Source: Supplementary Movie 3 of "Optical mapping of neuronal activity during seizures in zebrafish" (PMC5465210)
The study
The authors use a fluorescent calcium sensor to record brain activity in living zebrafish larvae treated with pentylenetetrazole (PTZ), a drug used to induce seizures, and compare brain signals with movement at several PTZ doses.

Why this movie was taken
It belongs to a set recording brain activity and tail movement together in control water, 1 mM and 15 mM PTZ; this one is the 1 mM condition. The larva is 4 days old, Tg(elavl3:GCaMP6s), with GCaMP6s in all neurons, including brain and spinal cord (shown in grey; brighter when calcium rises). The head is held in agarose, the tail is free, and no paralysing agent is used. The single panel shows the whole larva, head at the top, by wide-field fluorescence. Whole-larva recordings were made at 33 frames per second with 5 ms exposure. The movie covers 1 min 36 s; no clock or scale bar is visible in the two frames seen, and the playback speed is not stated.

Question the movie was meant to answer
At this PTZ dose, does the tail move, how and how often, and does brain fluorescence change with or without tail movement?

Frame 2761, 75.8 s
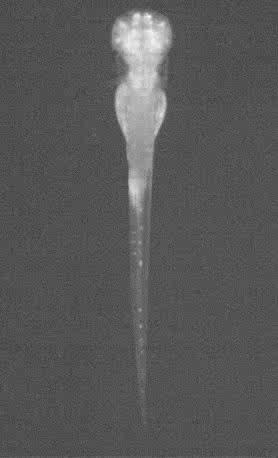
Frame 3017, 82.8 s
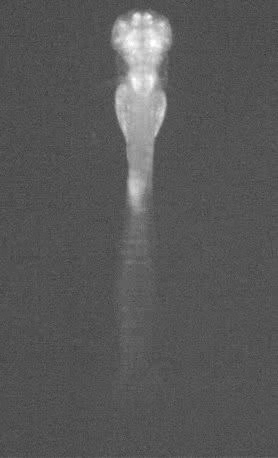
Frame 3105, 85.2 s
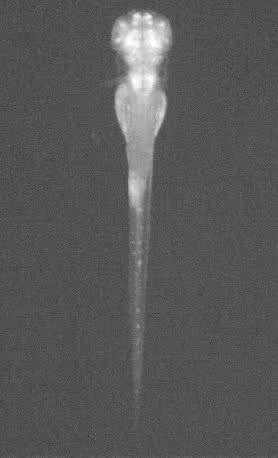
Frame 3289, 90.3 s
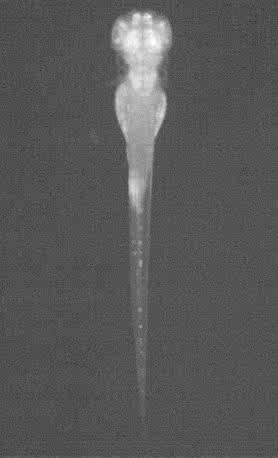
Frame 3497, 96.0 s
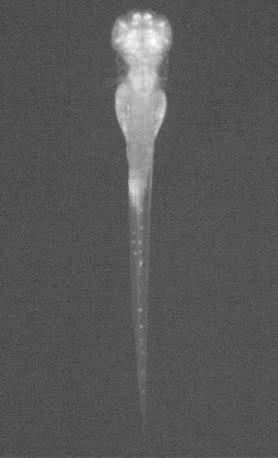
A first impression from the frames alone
A brain-first bout: bilateral hindbrain and midbrain calcium rises before the tail moves, reaches the movie's maximum and turns down before swimming ends. Seen in frames and earlier measurements: GCaMP6s rises from about 82.1-82.2 s while the tail is still sharp. The tail first blurs at 82.6-82.7 s. The caudal hindbrain reaches about 19% above rest near 84.2 s and eases before the tail stops near 85.1 s. The paired caudal patches stand out at 82.8 and 85.0 s far more than in earlier bouts. The bout lasts only about 2.4 s, yet its signal exceeds that of the 5 s and 7 s bouts, so calcium does not simply integrate swimming time. Established knowledge: GCaMP6s lags firing, so a visible lead means substantial firing before movement. Inference: this may be a different class of event, such as a contained hyperexcitable burst under partial GABA-A block or a bilateral sensory or arousal event that then releases swimming.

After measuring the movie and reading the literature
One swim bout begins in the brain first
In one zebrafish larva on a low dose of a seizure drug, paired spots in the hindbrain and midbrain lit up about half a second or more before one of its five bouts of tail beating, in a pattern not seen at the other four, but this is a single event whose cause the movie cannot show.

What cannot be settled comes first. This is one event, in one of five bouts of one larva. There is no second 1 mM movie, stimulus log or same-larva baseline, and tail position was checked only every 0.165 s, so the cause is untested and a very brief earlier flick could be missed.

What is seen is nevertheless clear. In bouts 2-4 the brain follows the tail: medial hindbrain and cerebellum brighten during swimming and peak near its end. Before bout 5, while the tail is still to within about a quarter of a pixel, two lateral patches in the caudal hindbrain and paired midbrain foci begin to brighten. A breakpoint fit puts hindbrain onset 0.9 s before the first blurred tail frame; a stricter threshold puts it 0.5-0.66 s before. The lateral patches rise 25-27% and turn down about a second before the tail stops. No other moment in the movie resembles the pre-tail map. Yolk edge, background, head and eye position do not explain the signal.

Several measurements narrow the first reader's account. The movie maximum holds for lateral hindbrain and midbrain, but not for cerebellum or the probable trigeminal spots. Medial medulla is only slightly above bout 4 and peaks at the bout's end. Bout 1 has a small medial lead alongside a slow tail bend, so brain-first timing is not strictly unique. My regions were drawn on a map that bout 5 dominates.

The lead does not repeat elsewhere. In the control larva 0 of 22 isolated bouts show a medulla rise beforehand, with coarser sampling and shorter bouts. In the 15 mM seizure of movie 4 brain and tail start together; movie 1 is too coarsely sampled, though one event has a similar hindbrain pair during movement.

The source paper, the nearest known work, plots tall caudal-brain peaks with little or no tail movement at 1 mM PTZ and attributes them to the drug (Fig. 3b). Its expanded 1 mM bout (Fig. 3e) shows no lead. What is left as new is one measured lead and its paired map.

I judge the brain-first event real (about 0.92). A contained hyperexcitable discharge is the best cause (about 0.45), then an unseen sensory or arousal event (0.3), ordinary preparation (0.15) and chance coincidence (0.05). The decisive test is many bouts per larva before and after 1 mM PTZ, aligned to first tail displacement at full frame rate, asking whether lead and map form two clusters only with drug.

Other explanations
1. Unseen sensory stimulus or spontaneous arousal that then releases swimming. For: bilateral midbrain plus hindbrain, delayed swim. Against: probable trigeminal spots do not rise beforehand (left -0.3±1.3%, right +2.7±1.0%), which argues against head touch; light and vibration stay open. About 0.3.

2. Normal preparatory or descending-command activity, unrelated to PTZ. For: motor-correlated midbrain and caudal medulla populations are known (PMC10545542; PMC4841782); bout 1 has a small medial lead. Against: 3 of the other 4 bouts and 22 of 22 isolated control bouts lack a lead. About 0.15.

3. An independent brain event that fell before a bout by chance. One such pattern in 96 s and five bouts gives roughly 5% for a one-second window (inference); cannot be excluded from one event. About 0.05.

4. Eye or fin movement drives the patches. Against: eye shift under 0.2 px and fin-region change near background. Under 0.05.

5. Artefact or a tail flick missed between decoded frames. Against: localised paired foci, flat yolk edge, head still, tail at its resting position in the preceding samples. Artefact about 0.02; a missed flick is within the 0.08 doubt above.

6. Calcium integrates swimming time. Rejected for the lateral patches: rise starts before sampled motion and a 2.5 s bout exceeds the 5 and 7 s bouts. Not rejected for medial medulla in bouts 3 and 4.

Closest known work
Nearest: PMC5465210 (source; opened): same preparation and dose, tall brain peaks with little or no tail movement at 1 mM PTZ. Left as new: one measured sub-second brain lead and its paired lateral hindbrain-midbrain map.

PMC9139036 (same group, 2022; passages read): midbrain most susceptible to PTZ, more midbrain-hindbrain correlation before ictal events at 15 mM. Differs: no tail-aligned single bouts in the passages read.

PMC6707163 (passages read): preictal to generalized transition in neurons and glia. Differs: no low-dose tail-aligned bout in the passages read.

PMC5529444 (passages read): PTZ raises tectum and cerebellum. Differs: paralysed, time-averaged.

PMC10545542 (passages read): locomotor region and medial caudal medulla activity scale with swimming. Differs: no PTZ; medial rather than lateral.

PMC4841782 (passages read): activity 1 s before a turn predicts its direction. Differs: lateralised, no drug.

PMC6134141 (passages read): hindbrain activity correlated with swim onset. Differs: visually evoked.

PMC8260785 (title and opening only): hindbrain rises seconds before spontaneous saccades.

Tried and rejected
Head or eye movement by gain-corrected shift fit: at most 0.19 px, positive control recovered; an earlier attempt failed on a library keyword and gave no result. Fin movement: near background. Yolk and background controls: flat or late. Slow tail drift before bout 5: none, though found before bouts 1 and 3, so the measure works. Match to Fig. 3b by timing: none by eye. Second copy of the pattern in this movie: none. Lead in movie 4: not clean. Lead in movie 1: untestable at 1.75 s; onsets from rest (37, 74, 214, 368, 464 s) show at most +2% beforehand. The breakpoint fit ran to its limit in some regions for bout 2 and is unreliable there. Cannot be run: full frame rate tail check, dose or same-larva baseline, stimulus log.

